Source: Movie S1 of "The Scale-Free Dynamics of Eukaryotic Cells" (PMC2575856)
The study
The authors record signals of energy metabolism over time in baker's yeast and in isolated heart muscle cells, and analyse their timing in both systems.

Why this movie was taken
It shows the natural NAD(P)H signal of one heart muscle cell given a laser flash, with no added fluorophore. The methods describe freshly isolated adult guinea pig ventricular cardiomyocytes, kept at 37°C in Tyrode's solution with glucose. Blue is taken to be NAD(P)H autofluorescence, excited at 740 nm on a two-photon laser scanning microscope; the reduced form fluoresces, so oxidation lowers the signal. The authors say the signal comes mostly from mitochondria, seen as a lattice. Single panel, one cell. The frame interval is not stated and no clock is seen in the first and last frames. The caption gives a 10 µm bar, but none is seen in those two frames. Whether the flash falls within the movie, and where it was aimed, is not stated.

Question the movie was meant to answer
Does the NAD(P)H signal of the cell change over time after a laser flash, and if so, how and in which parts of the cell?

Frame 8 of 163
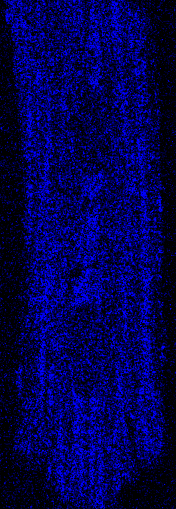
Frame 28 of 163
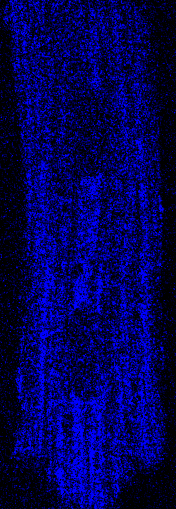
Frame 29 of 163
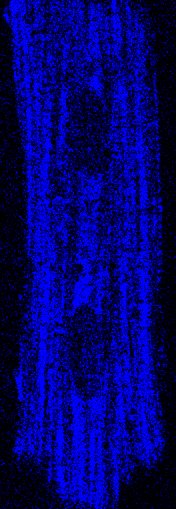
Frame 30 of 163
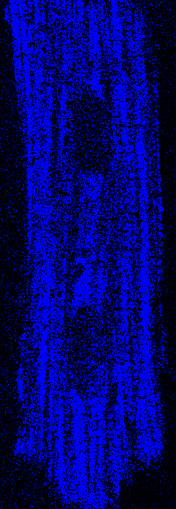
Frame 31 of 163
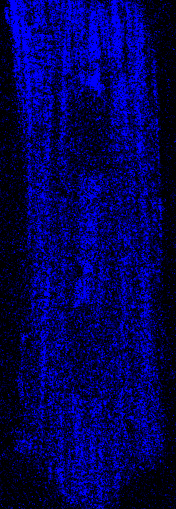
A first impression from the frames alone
A brief shortening follows every oxidation by two or three frames and is largest in the last cycles. In the frames, all six falls in NAD(P)H (near frames 8, 31, 64, 97, 123 and 153) are followed by inward movement of the tapered tip. The pit and midline mass move less and the far end hardly at all. The shift is about 1% or less at first, 1.4% at frames 125–126 and about 3% at frame 156, where the tip is visibly drawn in. The cell relaxes while the mitochondria are still oxidised, so lasting ATP-depletion rigor is unlikely. Meanwhile the redox swing shrinks, so mechanical output grows as the optical signal gets smaller. Inference: each depolarisation may release calcium onto myofibrils or a sarcoplasmic reticulum that becomes more loaded or more sensitive with every cycle. A spontaneous calcium release or a brief electrical change caused by loss of ATP are alternatives. The background does not mention contraction.

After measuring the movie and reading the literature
Heart cell shortens after each metabolic oxidation
In one flash-triggered heart muscle cell with oscillating energy metabolism, all six sudden oxidations were followed within one to four frames by a brief, real shortening, about 0.75% in the first three cycles and nearly 3% in the last, after which the cell had not fully relaxed when the movie ended.

The cause of what follows is untested: no calcium, voltage, ATP or drug experiment exists here, and there is only one cell. What is seen is that this cell moves. Tracking ten blocks along its length in every frame shows a brief shortening after six of six sudden losses of NAD(P)H signal, and none of comparable size elsewhere. They peak at frames 9-10, 33, 66, 99-100, 126 and 156, at 0.75, 0.72, 0.80, 1.08, 1.41 and 2.85%, against quiet noise near 0.1%. No circular shift of event times matches this (0 of 149).

It is a real contraction. The sarcomere-spaced band period falls at six of six events, by 1.2% on average, while 92 quiet frame pairs average +0.13% with SD 0.41. The cell widens each time, though barely in cycle two, and both flanks shorten alike. Dimming a synthetic still image produces no false strain. The tip looks most affected because displacement adds up along the cell.

The first reader's observation holds with amendments. The lag is one to four frames and lengthens in later cycles. Tracked shortening is flat for three cycles and then climbs; the bands agree that the last is largest but show no growth between cycles three and five. The redox fall shrinks to cycle four and then stays near 15 units, so the two are not simply reciprocal, and saturation clouds the redox values. The cell ends about 1% short, but the movie stops seven frames after the last peak.

On mechanism, the 100 s period in the caption implies about 3.3 s per frame, so each event takes many seconds to fade. That suggests a slow contracture rather than one twitch, though a train of small events is possible. A calcium rise on depolarisation leads, supported by uncoupler work in mouse cells and a guinea pig model in which calcium accumulates at the fifth oscillation. A short ATP/ADP effect on crossbridges is a serious rival: relaxation during oxidation argues only against lasting rigor. Growth could be load, sensitisation or photodamage.

The passages read and Figs 3-7 do not report or plot this contraction. Calcium release after mitochondrial depolarisation is known, so this is a new case of a known kind; the closest paper by title could not be opened. The residue is a dye-free record of metabolism and length together in one cell. A decisive test would image calcium and length in several cells, with a myosin inhibitor and with ryanodine or thapsigargin.

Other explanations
(a) Brief ATP/ADP change acting on crossbridges (transient rigor-type tension), about 30%. For: the group describes depolarised mitochondria as ATP consumers; slow time course; delay. Against: relaxation while NAD(P)H is still low; but glycolysis (10 mM glucose) could restore ATP, so only lasting rigor is made unlikely. Untested.
(b) Spontaneous sarcoplasmic reticulum release or an electrical event seen as an aliased twitch, about 12%. For: slow sampling. Against: smooth decay over many frames and mostly even profiles. A train of small events cannot be excluded, and frame 10 has an uneven profile.
(c) Contraction drives the oxidation, <5%. Against: the fall precedes shortening in 6 of 6. A small secondary effect is possible: NAD(P)H stays near its minimum through frames 124-126 and 153-157 and rises as the cell relaxes.
(d) Growth is cumulative 740 nm damage or calcium overload, about 50% for the growth alone; compatible with the main reading. For: incomplete relaxation at the end. One cell cannot decide.
(e) Drift, tilt, focus or tracking artefact, <2%. Against: band period falls in 6 of 6, widening in 6 of 6, synthetic test.
(f) Mitochondrial swelling, about 5%. Against: length falls while width rises, with recovery over a few frames.

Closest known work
Nearest opened: PMC3857829 (passages): mouse myocytes; FCCP depolarises mitochondria, raises cytosolic calcium and increases calcium waves. Same: depolarisation leads to calcium. Left as new: a shortening after each of six endogenous, drug-free oxidations in one cell.
PMC3983106 (passages): guinea pig model; little change in action potential shape through four oscillations, then ATP falls, SERCA is impaired and cytosolic calcium accumulates at the fifth. Differs: simulation, paced, Na/K-ATPase inhibited, no length.
PMC9852550 (passages): neonatal rat monolayers after ischaemia; potential instability, spontaneous contractions and contracture. Differs: no shortening locked to each oxidation in the passages returned.
PMC7077512 and PMC4151091, passages: same flash protocol in guinea pig cells; no cell contraction tied to oscillations in the passages returned.
PMC7861552 (passages): model of depolarisation and calcium alternans.
Not open: PMC3179563 (Zhou 2011, calcium sparks during mitochondrial oscillations; closest by title) and PMC4360058.

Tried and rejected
Measurements that went against the reading: band period does not reproduce the growth from cycle 3 to 5 (1.23, 1.36, 1.32%), and gives less than the tracker in cycles 1 and 6 (0.41 against 0.73; 2.05 against 2.84) and more in cycles 2-4. Cycle 1 is within band noise (5% of quiet pairs). Cycle 2 widening is near noise. The first single-frame band period gave r 0.17; a better baseline fit gave 0.37. Frame 10 has an uneven profile with a step near y=120. Shortening and redox fall are not reciprocal cycle by cycle.
Abandoned: threshold cell width, too noisy, replaced by strip tracking; S2 as a control; noise autocorrelation, which does not show the scan axis. Focus loss: tip brightness stays flat through frames 153-158 (144-150).

